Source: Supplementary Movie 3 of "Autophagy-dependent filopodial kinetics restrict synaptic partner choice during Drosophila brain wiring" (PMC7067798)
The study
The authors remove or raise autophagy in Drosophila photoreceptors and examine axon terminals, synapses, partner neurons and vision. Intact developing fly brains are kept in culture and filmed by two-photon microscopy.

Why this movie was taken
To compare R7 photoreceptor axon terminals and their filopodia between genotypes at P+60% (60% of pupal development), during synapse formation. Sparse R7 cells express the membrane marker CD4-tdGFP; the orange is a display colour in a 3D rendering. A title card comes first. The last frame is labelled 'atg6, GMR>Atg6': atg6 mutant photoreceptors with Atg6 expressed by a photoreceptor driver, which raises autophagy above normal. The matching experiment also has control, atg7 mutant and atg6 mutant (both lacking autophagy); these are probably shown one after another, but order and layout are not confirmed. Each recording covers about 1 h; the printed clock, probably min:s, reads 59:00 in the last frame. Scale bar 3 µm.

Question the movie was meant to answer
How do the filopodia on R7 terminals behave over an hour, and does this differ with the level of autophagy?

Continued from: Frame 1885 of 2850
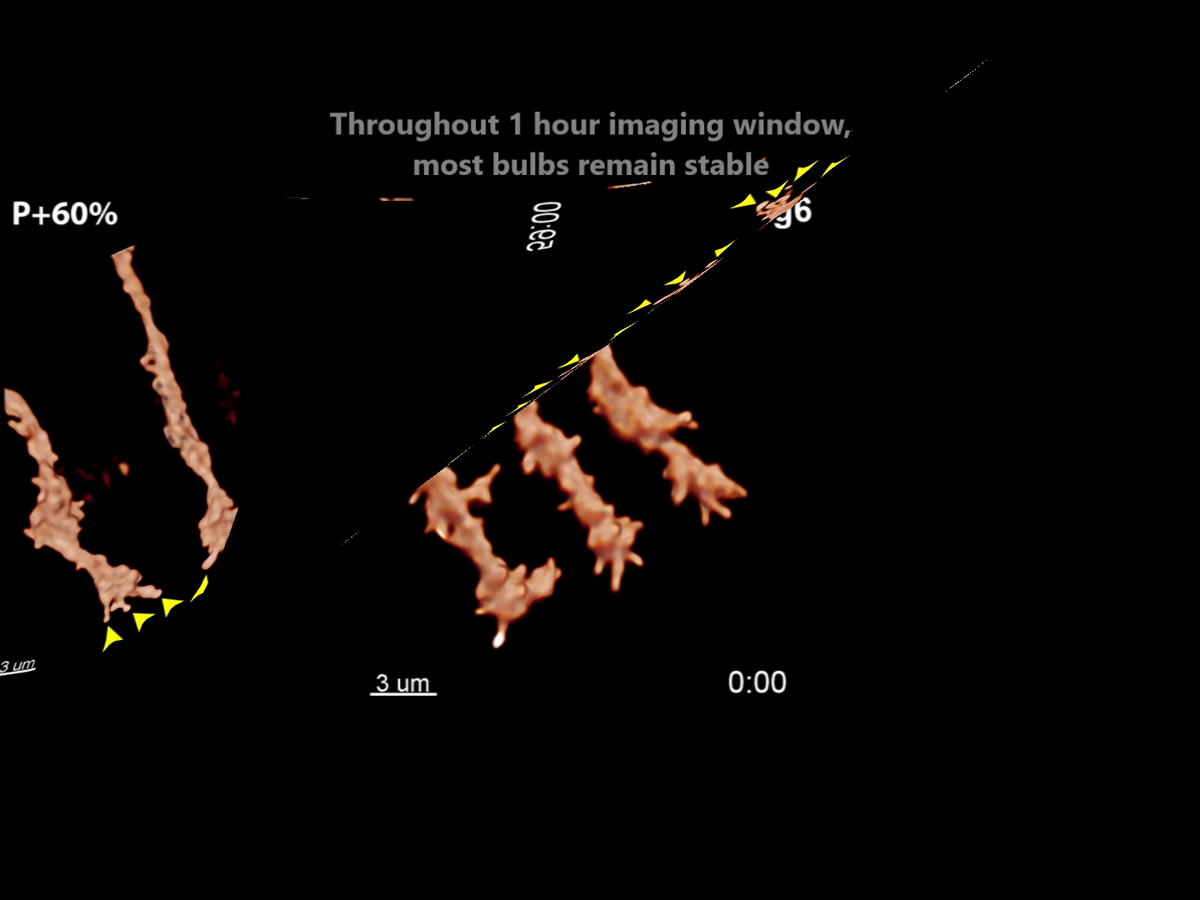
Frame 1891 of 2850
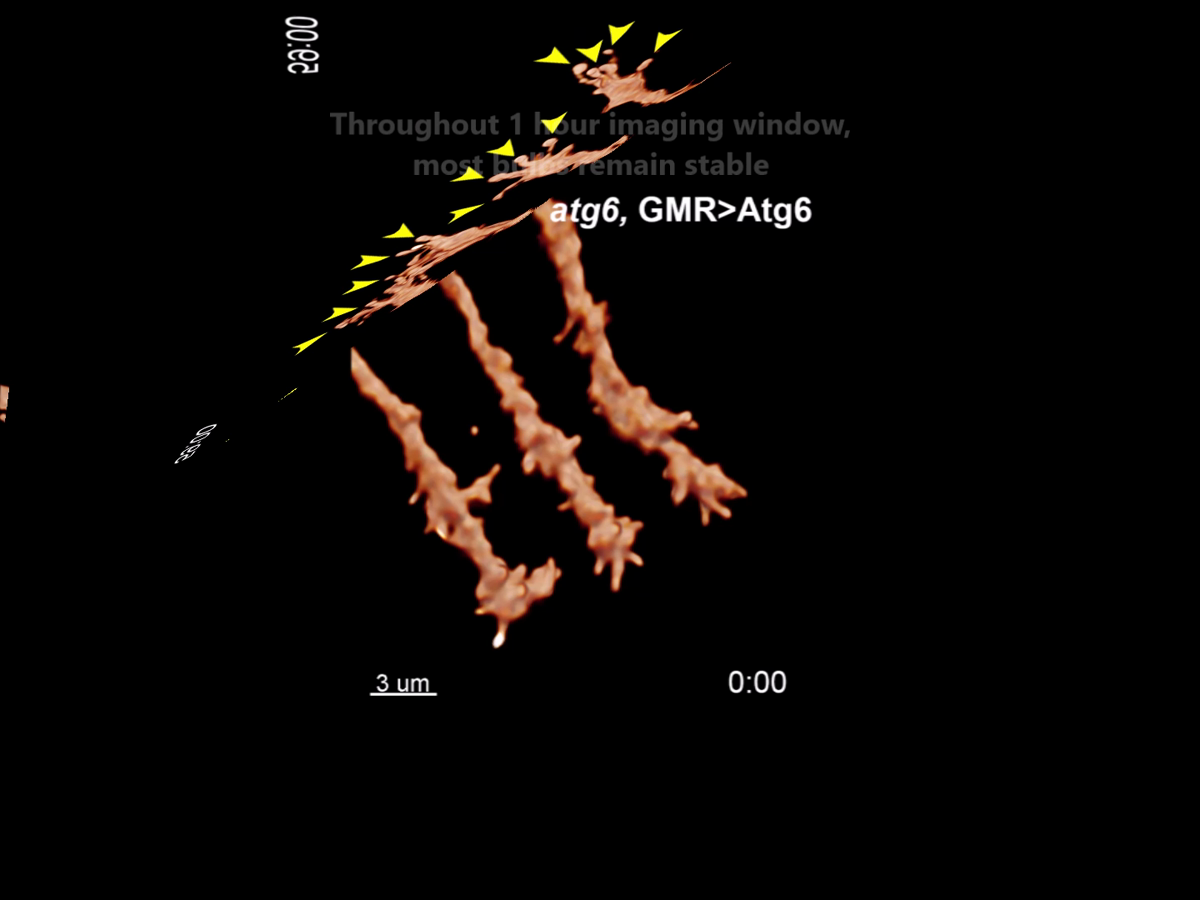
R7 terminals with raised autophagy make short filopodia but hold few candidate contacts at the start of their hour, and the label now confirms the genotype as atg6 with Atg6 driven by GMR. Because these cells carry the same atg6 mutation as the multi-bulb terminals, returning Atg6 to photoreceptors appears to remove the excess. That ties the excess to Atg6 loss in the photoreceptors rather than in their partner neurons. The long bulb typical of controls is also missing, which suggests overshoot beyond simple rescue, perhaps because seeding proteins are degraded too fast.

The three axons, now exposed along their shafts, are continuous and end at roughly similar depths, so excess autophagy has not grossly broken them down. Short side processes also stud the shafts well above the ends, so the cells can still start protrusions. One isolated speck beside an axon is too little to suggest fragmentation. The clock is still at 0:00, so whether any bulb forms and lasts remains untested.

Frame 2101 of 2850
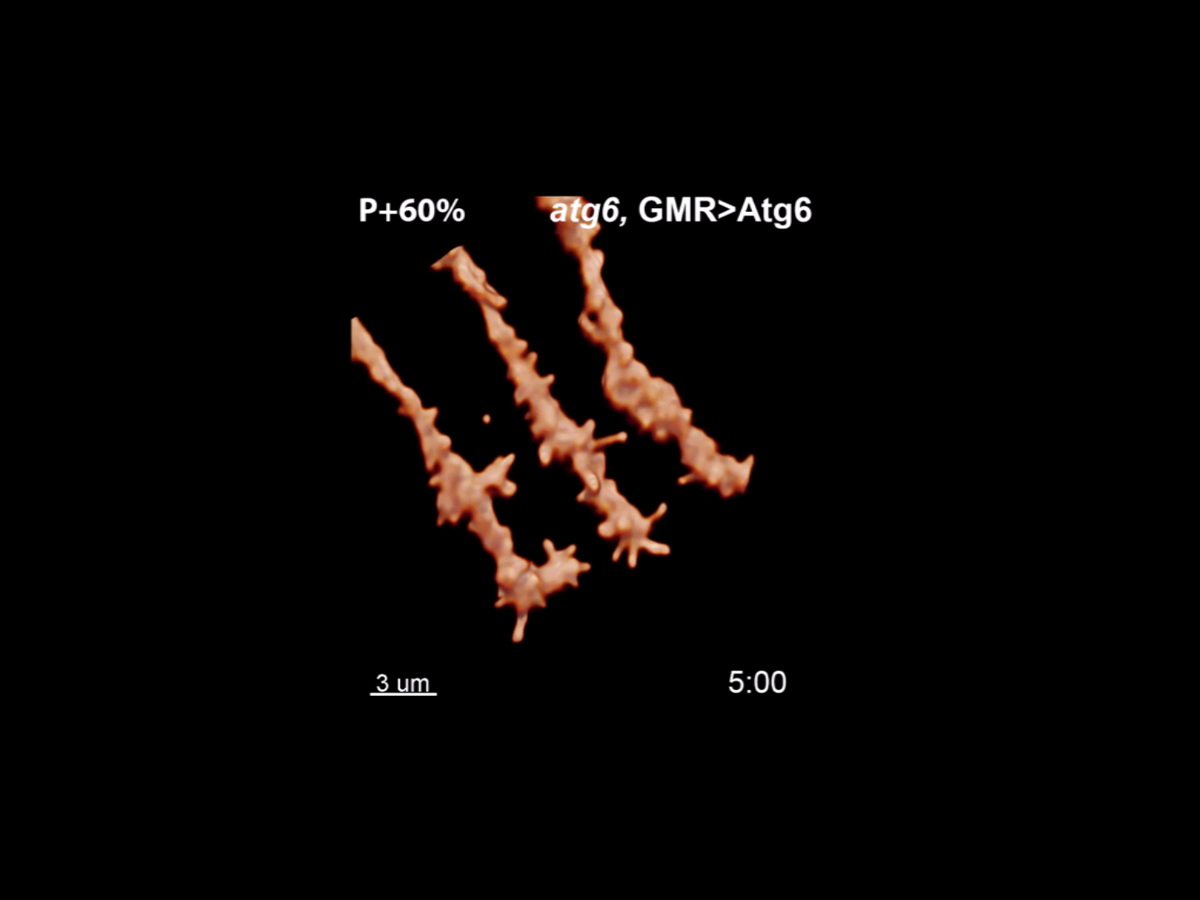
R7 terminals with raised autophagy rebuild their filopodia within minutes, and none has yet formed a bulb like those of controls. In one minute the middle terminal extends a thin, straight filopodium of roughly 2 µm, but by 5 minutes that terminal has only a crown of shorter fingers, while a new thin process projects from the same axon's upper swelling. On a neighbouring axon, the side process from the swelling shrinks away by 5 minutes, and one higher up is no longer extended, leaving at most a small loop against the shaft.

Growth to control-like lengths means that actin assembly and membrane supply are adequate, so the deficit probably lies in capturing or keeping seeding material. The one exception may be the modest tip I noted on the first terminal: its narrow process is present at each sampled time but changes length, and its tip is now barely wider than its shaft. The caption says raised autophagy destabilises bulbs; five minutes mostly show failure to form them.

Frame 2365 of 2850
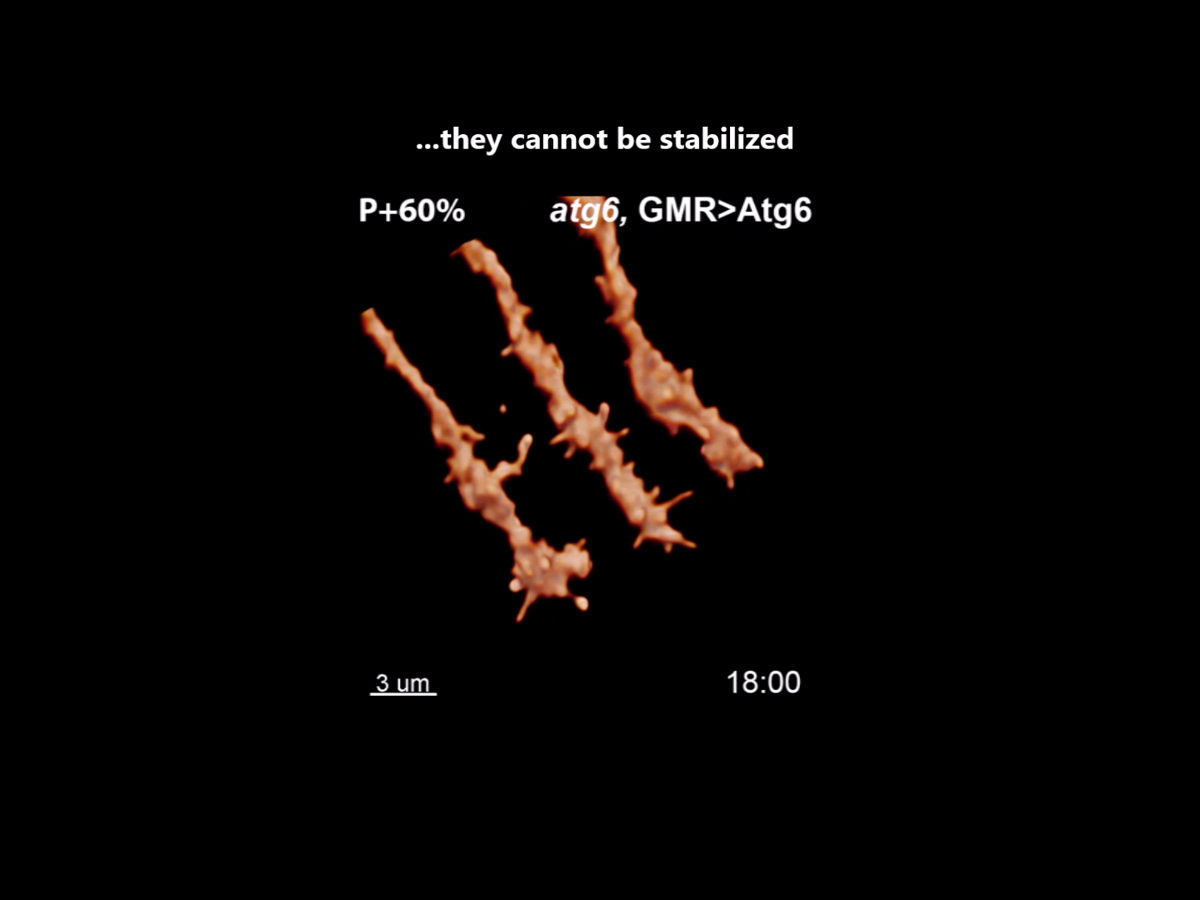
R7 terminals with raised autophagy do form bulb-tipped filopodia, but none seen so far lasts more than a few minutes. At 6 minutes the middle terminal carries a long filopodium with a modest bulb and a neighbour a smaller one; by 7 the first has shortened and the second is a blunt point. The middle terminal tries again, with a filopodium of about 2 µm that has a rounded tip at 10 minutes; at 11 that one is short and blunt while a different, slender one beside it is the round-tipped candidate. By 18 that terminal bears only thin, tapered processes.

Initiation and early swelling therefore work, and what fails is holding the bulb, probably because excess autophagy removes seeding material before a contact is secured. The control's rival bulb also failed, but only after many minutes and beside a lasting one; here no lasting winner has emerged. The first terminal's narrow process shrank to a stub by 6 minutes. At 17 minutes a new filopodium on that terminal carries a distinct marked bulb, still rounded at 18, when a side branch of the same axon, which persisted while changing shape, also has a rounded tip; their fate is still open.

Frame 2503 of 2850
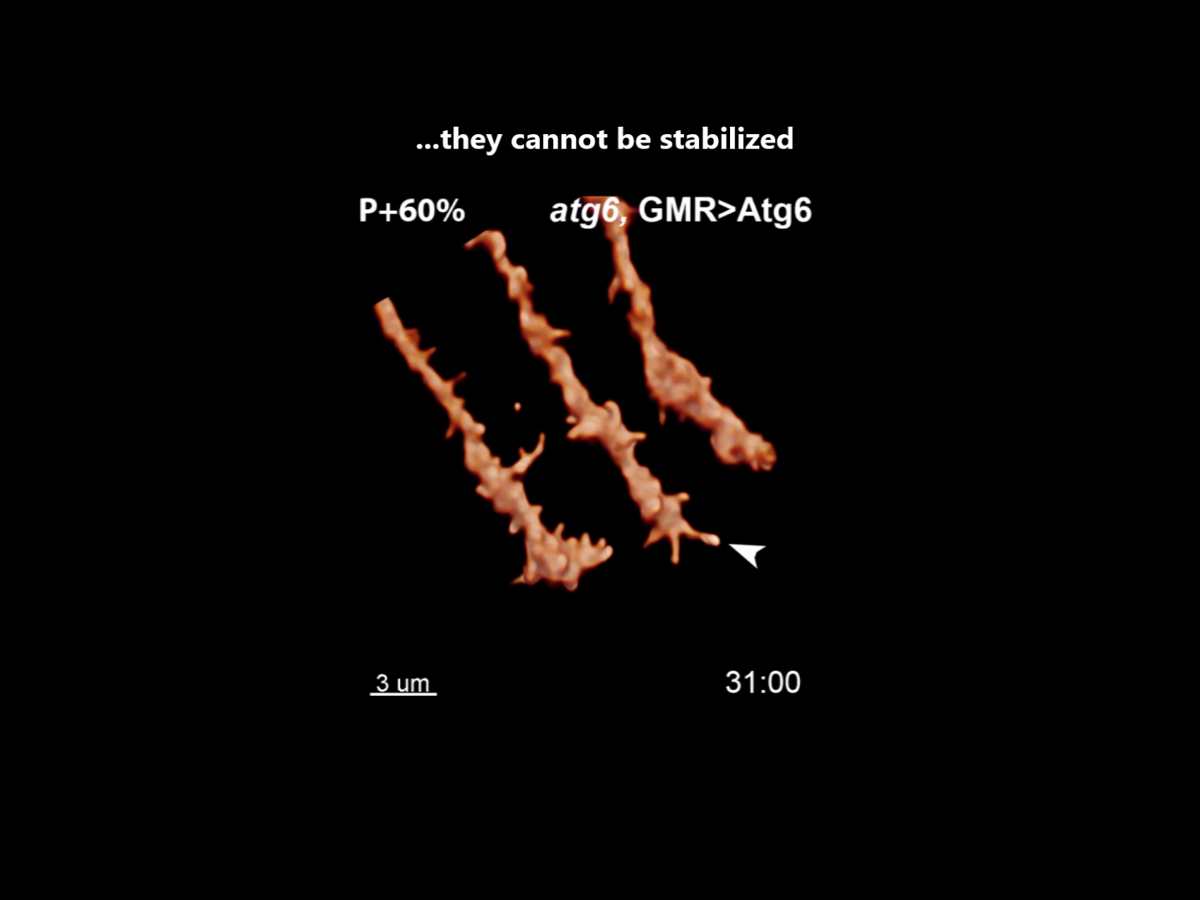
R7 terminals with raised autophagy can hold a candidate contact for several minutes, so the defect is a shortened hold rather than immediate collapse. The middle terminal bears only a crown of short fingers at 22 minutes, but by 24 it has a longer filopodium with a rounded tip, which thickens by 27, then slims and is still there at 31, now marked by the arrowhead. About seven minutes is the longest bulb-like tip seen in this group, yet its end is small and not steadily growing, perhaps because seeding material is removed about as fast as it arrives.

The first terminal's marked bulb is a short blunt tip by 19 minutes and no longer distinct by about 20, so it lasted only a few minutes. Its axon's side branch persists for all 13 minutes, but its ends fork, lengthen and shorten repeatedly, so a lasting base is not a stabilised bulb. The third axon grows and withdraws thin filopodia within about three minutes, from both shaft and terminal, showing that exploration continues. Whether the marked tip survives is the next test.

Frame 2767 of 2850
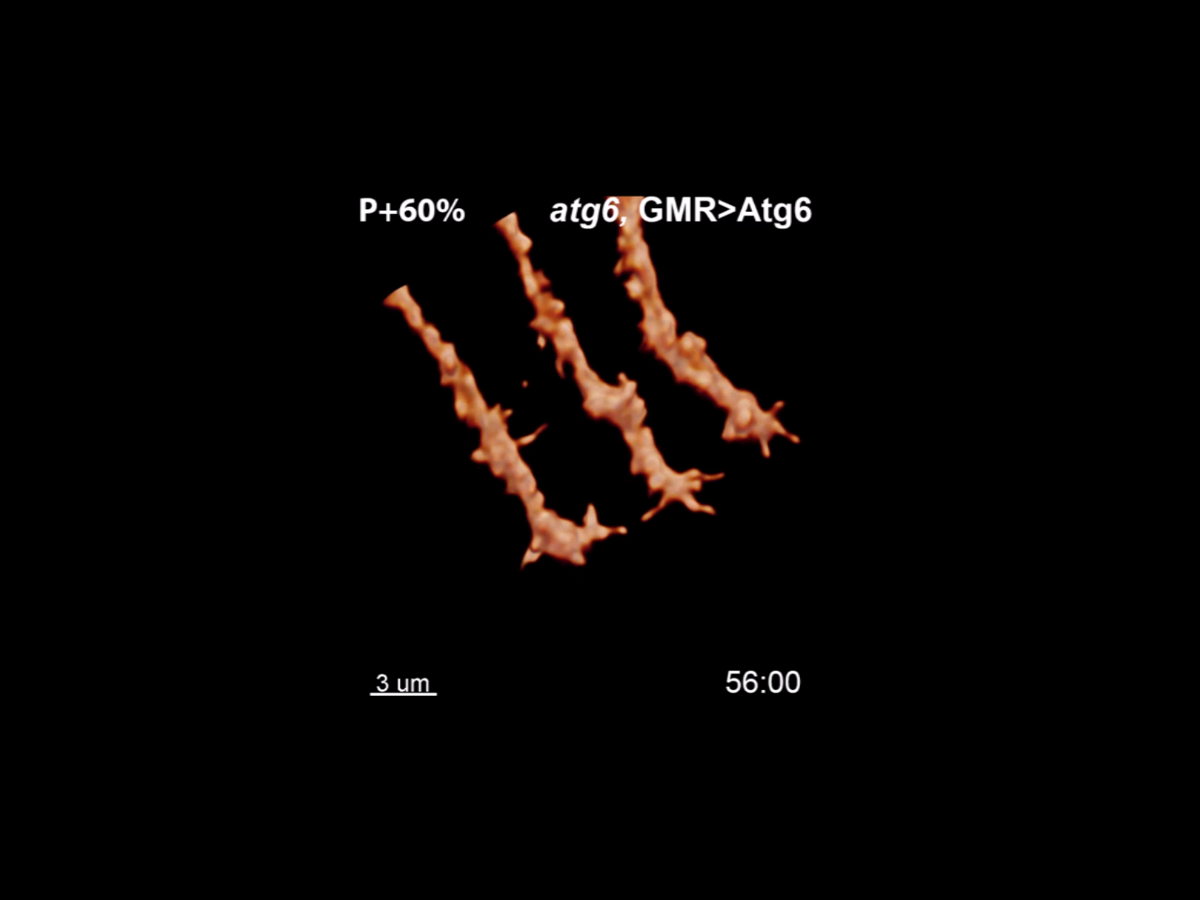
R7 terminals with raised autophagy keep testing contacts but secure none through 56 minutes. The middle terminal's marked filopodium has shortened by 32 minutes; by 35 two long filopodia project there, so the original is hard to follow, and by 40 both are slender without a distinct bulb. That terminal then carries a changing set of fingers, all thin and tapered at 56. The third terminal has two small round-tipped filopodia at 41 minutes, both marked; one is withdrawn and the other short by 42, and no bulb is left by 43. The first terminal holds a rounded tip from about 47 to 51 minutes and has lost it by 53; its apparent detachment at 48 probably reflects a shaft too faint to render, not shedding. All three terminals can therefore begin a bulb, and none keeps one.

The first axon's side branch thins to a thread by 48 minutes, and a filopodium nearly 2 µm long on its terminal exists only at 52. Growth capacity thus lasts while bulb retention fails, consistent with overly rapid removal of seeding material. Because Atg6 also serves endosomal traffic, excess Atg6 might contribute by that route, and three terminals are few.

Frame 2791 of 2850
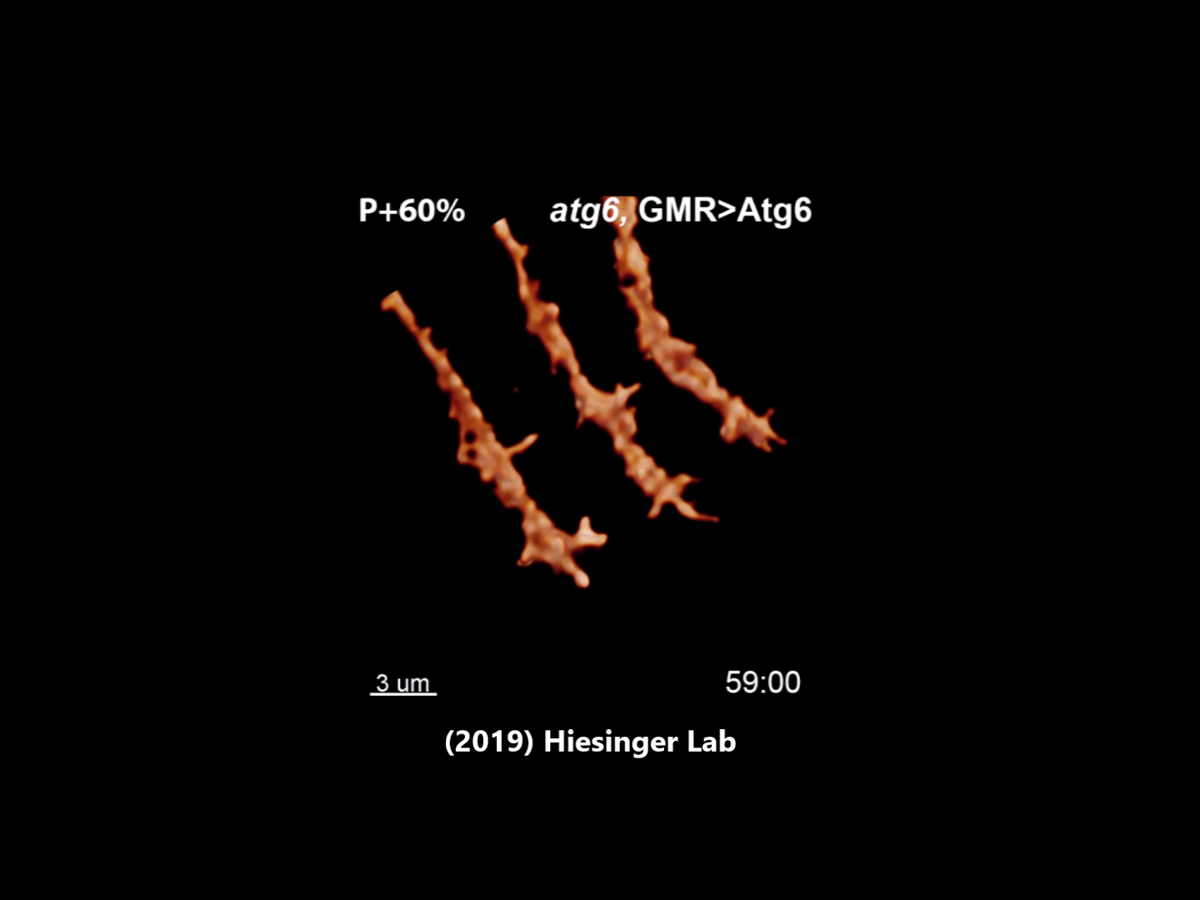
R7 terminals with raised autophagy end the hour still starting new candidates, with none held long enough to match a control contact. On the first terminal, a new downward filopodium with a small rounded tip appears by 57 minutes and is still there at 59, while the neighbouring pointed process becomes blunt. Their fate falls outside the recording. The first axon's side branch, a thread at 56 minutes, thickens again by 59. The middle and third terminals end with thin, tapered fingers and no distinct bulb.

Across the genotypes, terminals lacking autophagy hold several bulbs for up to an hour, each control terminal holds one, and those with raised Atg6 lose theirs within minutes, while all keep exploring. Autophagy therefore probably limits contact stabilisation rather than filopodial growth. Removal of seeding proteins would explain this, but membrane labelling cannot show it. Small pits in the first axon's shaft by 59 minutes could be gaps between folds or rendering thresholds, so they are not evidence of autophagic vacuoles.

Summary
R7 axons search for synaptic partners in the medulla with actin-based filopodia. Most filopodia are brief trials, while a few swell into bulbs and persist as likely synaptic contacts. Two control terminals each held one bulbous filopodium from 0 to 59 minutes while short spikes came and went. A rival bulb on one formed at about 20 minutes, collapsed at 38, was back from about 46 and was gone by 56. Terminals lacking Atg6 or Atg7 began with several bulbs, and most marked ones lasted through the hour, although two marked atg7 bulbs were lost by 40 minutes and thin filopodia still grew and shrank. Terminals with Atg6 driven in the atg6 mutant background extended many filopodia, but their bulbs were small and lasted minutes: the longest held from about 24 to 31 minutes and had shortened by 32. Exploration thus continued in every genotype, while contact retention changed. Probably autophagy removes synaptic seeding proteins from filopodia, making terminals compete for scarce material. CD4-tdGFP, a membrane marker, cannot show this, but a companion recording shows Atg5-GFP gathering in one bulb for about 10 minutes before it withdraws, and the authors' later commentary names Liprin-α and Syd-1 as cargo in photoreceptor filopodia [PMC10472837].

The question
R7 filopodia divide into brief explorers and lasting bulbs, and the balance differs with autophagy. Controls keep one bulb per terminal (frames 151 to 1045), mutants lacking autophagy keep several (1051 to 1873), and raised Atg6 leaves none lasting the hour (1891 to 2791). The movie clearly shows this difference among the terminals displayed, but answers the wider question only partly. It shows two control terminals, four of each mutant and three with raised Atg6, without counts, and some touching terminals cannot be separated. Atg6 also serves endosomal traffic; the atg7 match makes autophagy likelier for the loss effect, but no such check covers the raised-Atg6 effect.

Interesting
First, one control bulb shrank from about 1.0 to 0.65 µm between 16 and 18 minutes, just before its rival formed at 20, and stayed small when the rival failed at 38; the rival was then rebuilt at nearly the same place. Material may have passed one way between them, and the site may retain actin regulators or a nearby partner. I am sure of the shrinkage and moderately sure of the recurrence, but the link is one episode. Tracking labelled Syd-1 or Liprin-α with Dm8 membrane would test this.

Second, two atg7 terminals were bridged from about 17 to 46 minutes, apart by 50, touching or nearly touching from 53 to 58 and apart at 59. Surplus long filopodia may let neighbouring R7 cells touch and strain their normal spacing. I am unsure, since overlap could mimic contact. Two-colour labelling of neighbours or split GFP, with controls at matched spacing, would test it.

Third, one raised-Atg6 axon kept a side branch above its terminal for most of the hour while its tip forked, shrank and regrew. Its base may be held by microtubules or adhesion, independently of bulb stabilisation. I am fairly sure it persisted, but it is one example. Microtubule imaging and counts across genotypes would test this.

